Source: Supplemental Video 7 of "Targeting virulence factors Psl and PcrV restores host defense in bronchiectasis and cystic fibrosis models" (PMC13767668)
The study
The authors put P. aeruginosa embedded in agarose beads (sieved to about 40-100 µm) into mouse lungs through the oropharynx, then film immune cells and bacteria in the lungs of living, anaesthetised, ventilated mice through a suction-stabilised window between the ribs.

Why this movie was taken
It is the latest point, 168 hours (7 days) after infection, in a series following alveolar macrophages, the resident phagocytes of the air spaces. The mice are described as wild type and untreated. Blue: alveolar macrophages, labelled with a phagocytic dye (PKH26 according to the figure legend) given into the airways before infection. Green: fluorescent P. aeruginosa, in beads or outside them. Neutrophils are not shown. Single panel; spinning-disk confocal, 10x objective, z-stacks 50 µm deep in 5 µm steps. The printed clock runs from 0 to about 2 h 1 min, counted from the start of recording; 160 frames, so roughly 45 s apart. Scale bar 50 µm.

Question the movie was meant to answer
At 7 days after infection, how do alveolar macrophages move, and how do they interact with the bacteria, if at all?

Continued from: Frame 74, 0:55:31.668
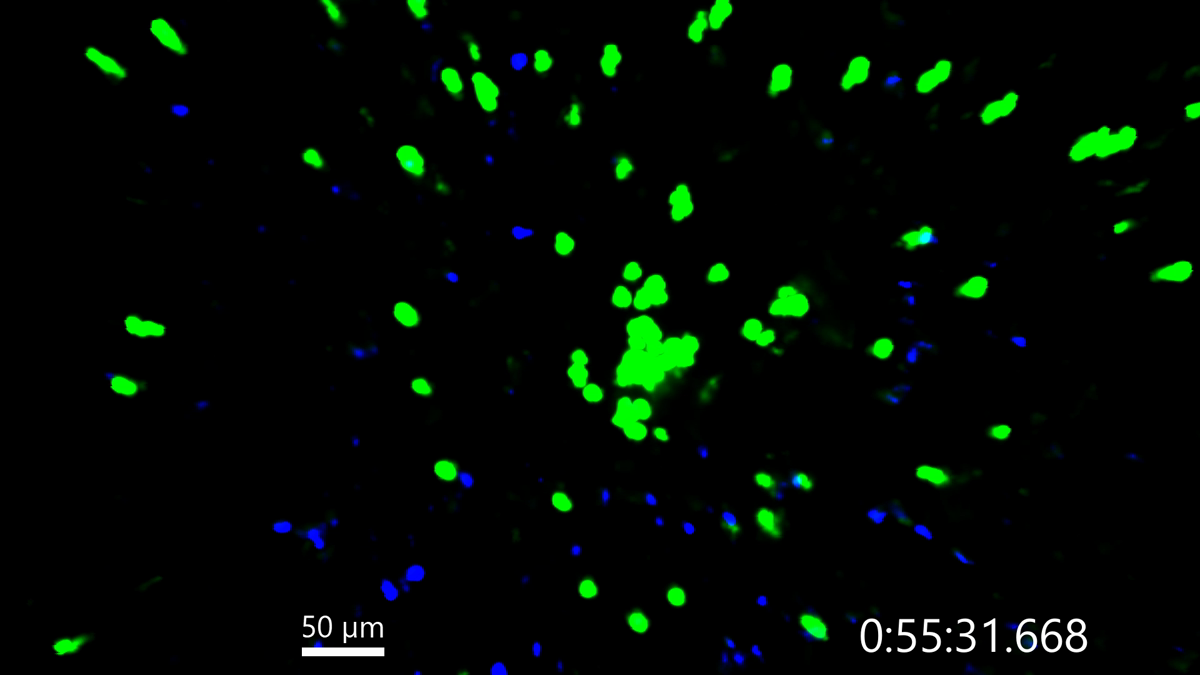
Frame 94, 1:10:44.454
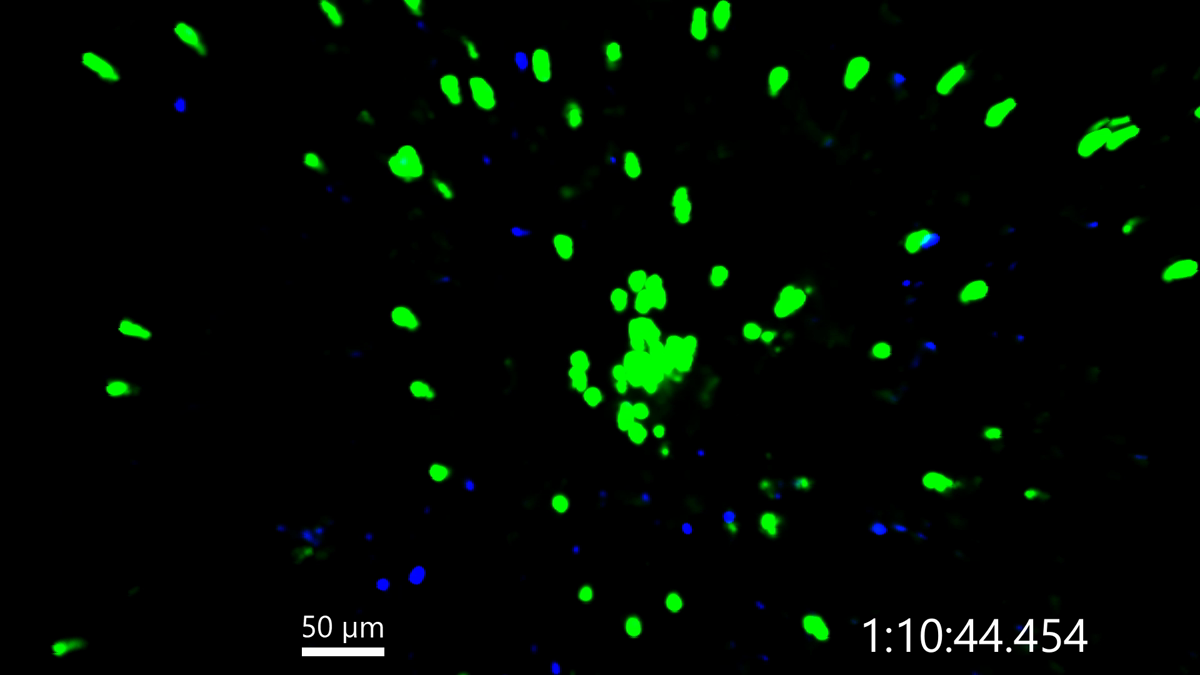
The alveolar macrophages remain sessile for another 15 minutes, and none approaches the *P. aeruginosa* mass, whose main lobes keep their arrangement. Their PKH26 signal thins, becomes plentiful again about ten minutes in, then weakens once more. Bodies dim and return together, within single frames and at familiar positions, while the bacteria change much less. Cell death or irreversible bleaching cannot explain that recovery; a field-wide change in recorded dye fits best, though its cause is not shown.

The long-watched macrophage and its bacterial neighbour come apart. A gap opens by about 1:02 and stays at roughly 5-12 µm; fading dye makes the cell look smaller and exaggerates it, but the gap remains when the dye brightens. Their long adjacency therefore ended without engulfment.

The overlap on the side of the mass away from the macrophage row loses its dye for a few minutes, then shows it again within the bacterial signal through most of the last seven. This fits a macrophage holding bacteria, but vertical stacking remains possible. Above the row, dye now lies mainly at one end of the bacterial body, which looks more like contact.

At the field edge beyond the mass, the bacterial body that had neared its neighbour moves back, widening their spacing from about 40 to 58 µm while a nearby macrophage stays put.

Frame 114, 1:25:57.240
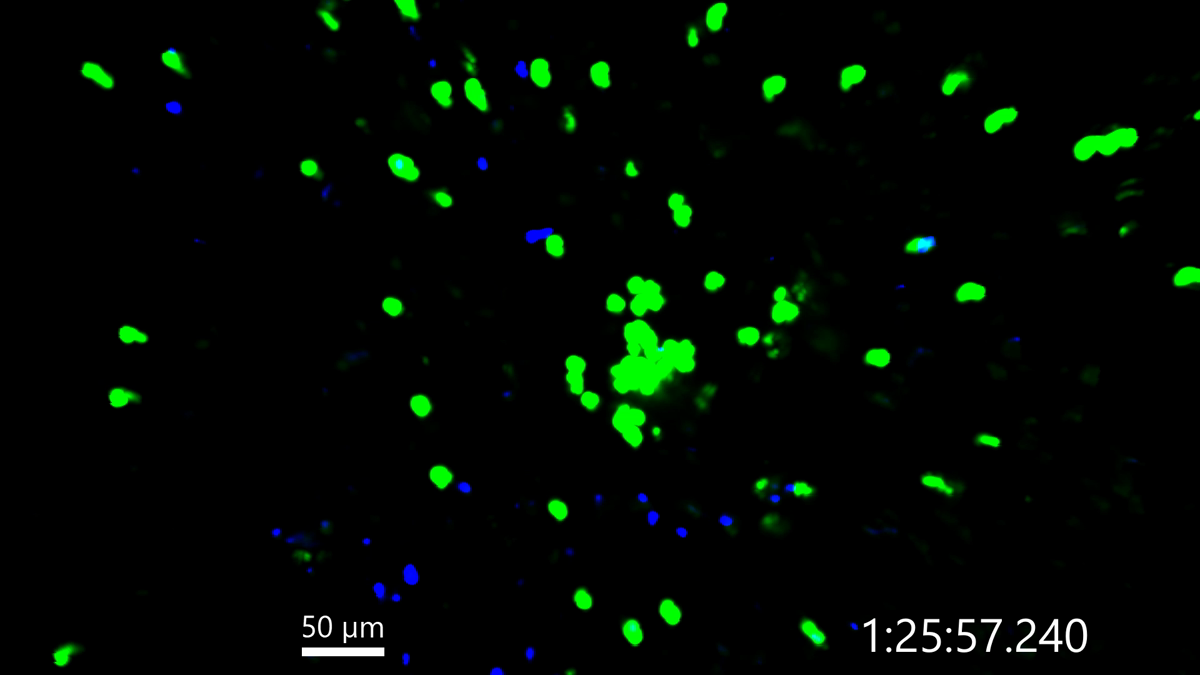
One alveolar macrophage now behaves differently from its sessile neighbours: it appears to reach toward and then touch a bacteria-positive body beyond the mass, on the side opposite the large macrophage group. About 18 µm separated them. The macrophage first lengthens on the facing side, a thin process nearly bridges the gap in the last minutes, and its PKH26-labelled body then lies against its target. Its rear also advances roughly 10 µm while nearby bodies drift slightly the other way, so slow crawling at about 1 µm/min is likely, although unseen parts of the cell may have entered the imaged depth. This is the first good sign of motility, but it is contact, not engulfment.

The other macrophages hold position. The two long-standing overlaps persist, and dye reappears in bacterial bodies at the lower edge, so its earlier loss there did not mean release. A small PKH26 spot appears within the otherwise unchanged mass, possibly an associated macrophage fragment or overlap in depth.

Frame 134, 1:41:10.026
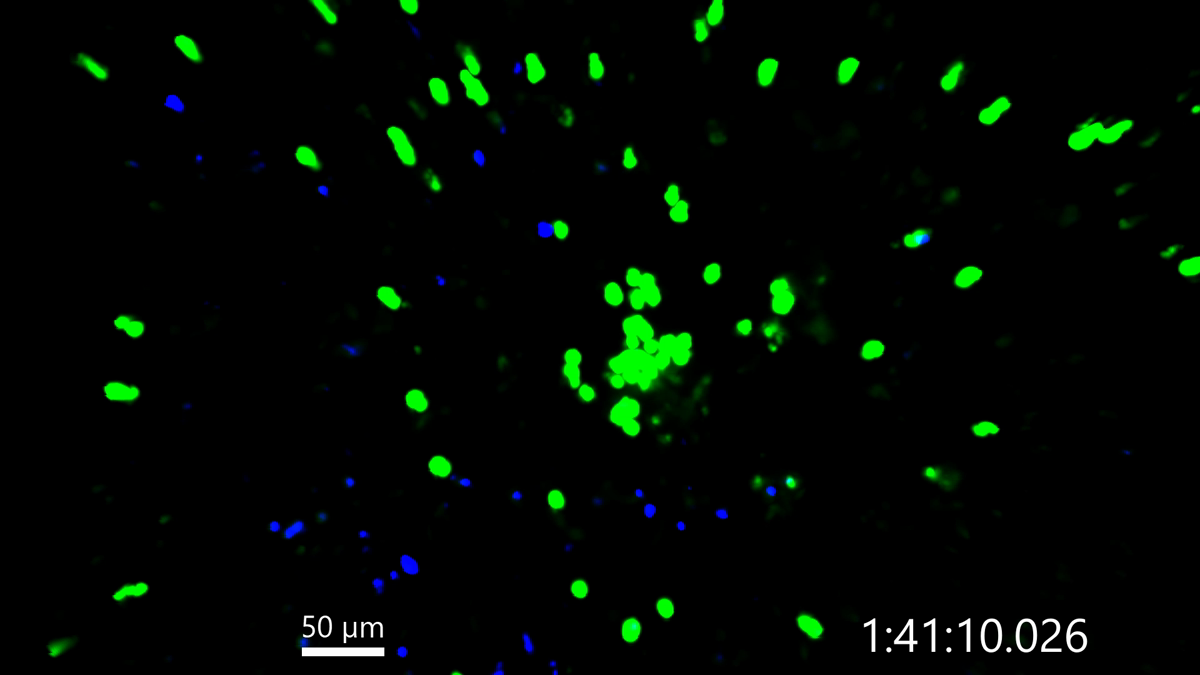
The reaching macrophage keeps close to its target for another 15 minutes but does not hold it steadily and does not engulf it. Its PKH26 signal overlaps the edge of the bacteria-positive body until about 1:31. A small gap of some 1-3 µm then opens for about seven minutes, and the two touch again by 1:40. That return is made by the bacterial body, which swings about 12 µm around the front of the macrophage in three minutes or so while neighbouring bodies stay put. It is probably mobile itself, yet the companion recording of this field shows no neutrophil label on it.

Meanwhile the macrophage shortens from about 16 to 10 µm: its rear moves roughly 8-9 µm forward relative to nearby bodies while its front stays near the target. This fits a crawling cell pulling in its tail, probably by actomyosin contraction, though rounding or part of it leaving the imaged depth could look similar.

Other macrophages remain sessile. One long-watched overlap beyond this pair loses its dye in the last six minutes, while another, on the far side of the mass, keeps it, so only the latter is strengthened as possible uptake. The spot within the otherwise unchanged *P. aeruginosa* mass was transient and no longer supports association. Near the large macrophage group, a bacteria-positive body brightens in place, probably rising into focus.

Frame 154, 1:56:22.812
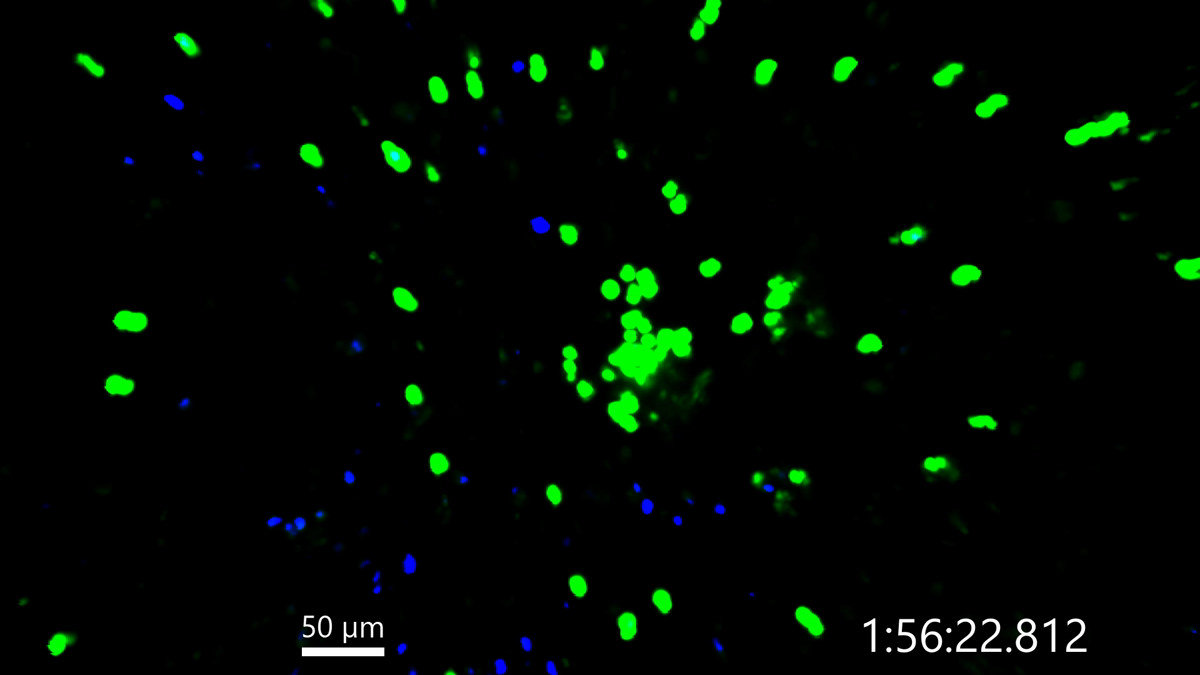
The reaching macrophage loses contact without engulfing its target. They still touch just before 1:42, but a gap opens by 1:43 and persists at about 4-9 µm. Relative to nearby bodies the macrophage hardly moves, while the bacteria-positive body swings back roughly 12 µm toward the mass. Contact was therefore intermittent over about 18 minutes and was not a firm capture. The target dims and brightens as it shifts, so tilting through the imaged depth could contribute.

Off to the side of the mass, above the large macrophage group, another bacteria-positive body moves steadily about 11-12 µm past its neighbours, a little under 1 µm/min. At the edge of the mass itself, one rounded unit shifts about 6 µm outward and now lies apart from it. The companion recording shows almost no neutrophil label on the first of these or on the target, so a neutrophil carrier is not supported there; another phagocyte or a drifting clump remains possible.

Other PKH26-labelled macrophages remain sessile, and the mass otherwise keeps its outline. The overlap beyond the reaching pair regains its dye for at least the last seven minutes, so its earlier loss did not mean release. It and the overlap on the mass's far side remain candidates for uptake.

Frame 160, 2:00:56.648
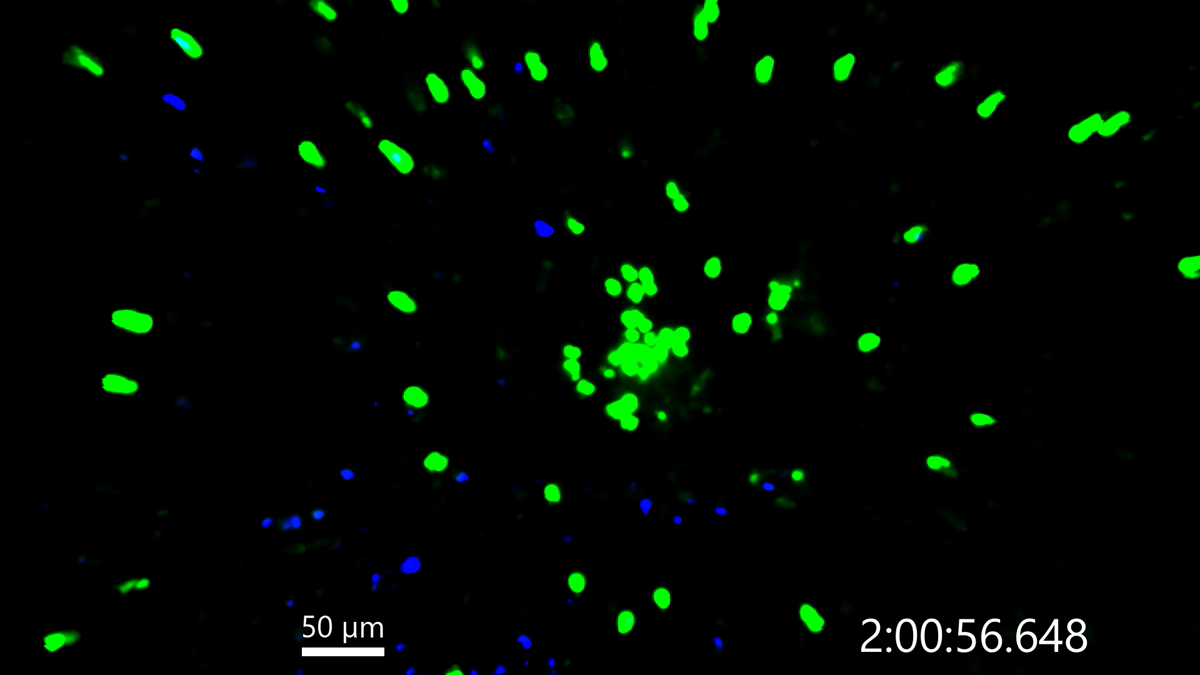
The recording ends with the alveolar macrophages still sessile and the *P. aeruginosa* mass unchanged. The reaching macrophage does not regain its target or follow it. In the last minute and a half the bacteria-positive body shifts about 4-5 µm farther away relative to its neighbours and shrinks and dims, so it is probably crawling or tilting out of the imaged depth.

Beyond the large macrophage group, near the field edge, a bacterial body reappears where one was visible until about 1:53, and stays for the last two minutes or so. It has no visible approach path, so it more likely came back into focus than arrived or grew. The unit that separated from the edge of the mass does not clearly travel further.

The overlap beyond the reaching pair keeps its dye, while on the mass's far side dye now lies at the bacterial body's edge, which weakens that case for uptake. Over two hours, then, resident macrophages showed little patrolling, one probable reach with broken contact, no recruitment to the mass and no completed engulfment, although bacteria swallowed before filming cannot be excluded.

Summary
Alveolar macrophages normally patrol the air-facing alveolar surface and engulf bacteria (PMC12594175), but an agarose bead is too large for one cell to swallow. At seven days, abundant *P. aeruginosa* persists here as one large mass and dozens of separate bodies, many 9-13 µm across. The PKH26-labelled macrophages are scattered, and many signals are smaller than a whole cell.

Over two hours most macrophages stayed sessile, with a median net shift near 0.1 µm/min including tissue drift. One macrophage lay beside a bacterial body for about an hour without wrapping it, then a gap opened. Another reached a bacterial body by 1:24, touched it intermittently, and lost it by 1:43. Some bacterial bodies moved: one about 45 µm by 0:25, others 10-20 µm, some back and forth. The mass kept its general outline; one unit at its edge moved about 6 µm clear of it. PKH26-positive area fell by about 85%, mostly in abrupt steps shared across the field and partly reversible, so macrophage loss cannot be inferred.

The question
The movie answers partly. Resident macrophages were nearly immobile: the groups at 0:00 and 0:13 remain in place at 0:46 and 2:00, although fewer pieces are visible. Interaction was sparse, with prolonged adjacency, one probable reach and contact (1:25) later lost, no recruitment to the mass and no completed engulfment.

Persistent overlap, best seen in the body beyond the reaching pair in all five frames, could mean bacteria swallowed before filming; its dye was lost only briefly. The 50 µm depth, tissue motion and fragmentary dye leave this unresolved. The 6-hour movie of the series shows selected macrophages tracked over tens of micrometres near a bacterial mass, so the contrast is suggestive. Sessile alveolar macrophages are also described in other live-lung imaging (PMC12890529), and without uninfected lung the movie cannot show whether infection reduced motility.

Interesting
First, the mass looks nearly solid at 0:00 but resolves at 2:00 into rounded units about 7-10 µm across. A companion recording of this same field and period, with neutrophils labelled, shows neutrophils crowding the mass and their signal overlapping about half of it. It is probably a mixed cluster of neutrophils and bacteria, perhaps around bead remains. Confidence is moderate, because overlap in depth could mimic uptake and dimming may have revealed the units. Nuclear and agarose labels with high-resolution imaging would separate these.

Second, most isolated bacterial bodies do not carry that neutrophil signal (only about one in ten does), so they are mainly microcolonies or are held by other cells. The body that ran 45 µm is an exception: it coincides with a neutrophil when it stops. Confidence in neutrophil transport there is moderate. The target of the reaching macrophage also moved but showed no neutrophil signal, so its carrier, if any, is unknown. Faster stacks with monocyte and macrophage reporters would test this.

Third, many PKH26 signals are too small for whole macrophages. The companion recording displays more and dimmer dye in the same places, so some pieces are probably only the brightest parts of cells; cell parts, debris or transferred dye remain possible and would make some overlaps misleading. Confidence is low to moderate. A genetic macrophage reporter, SiglecF staining and a death marker would distinguish these, while a pH-sensitive bacterial label would test uptake.

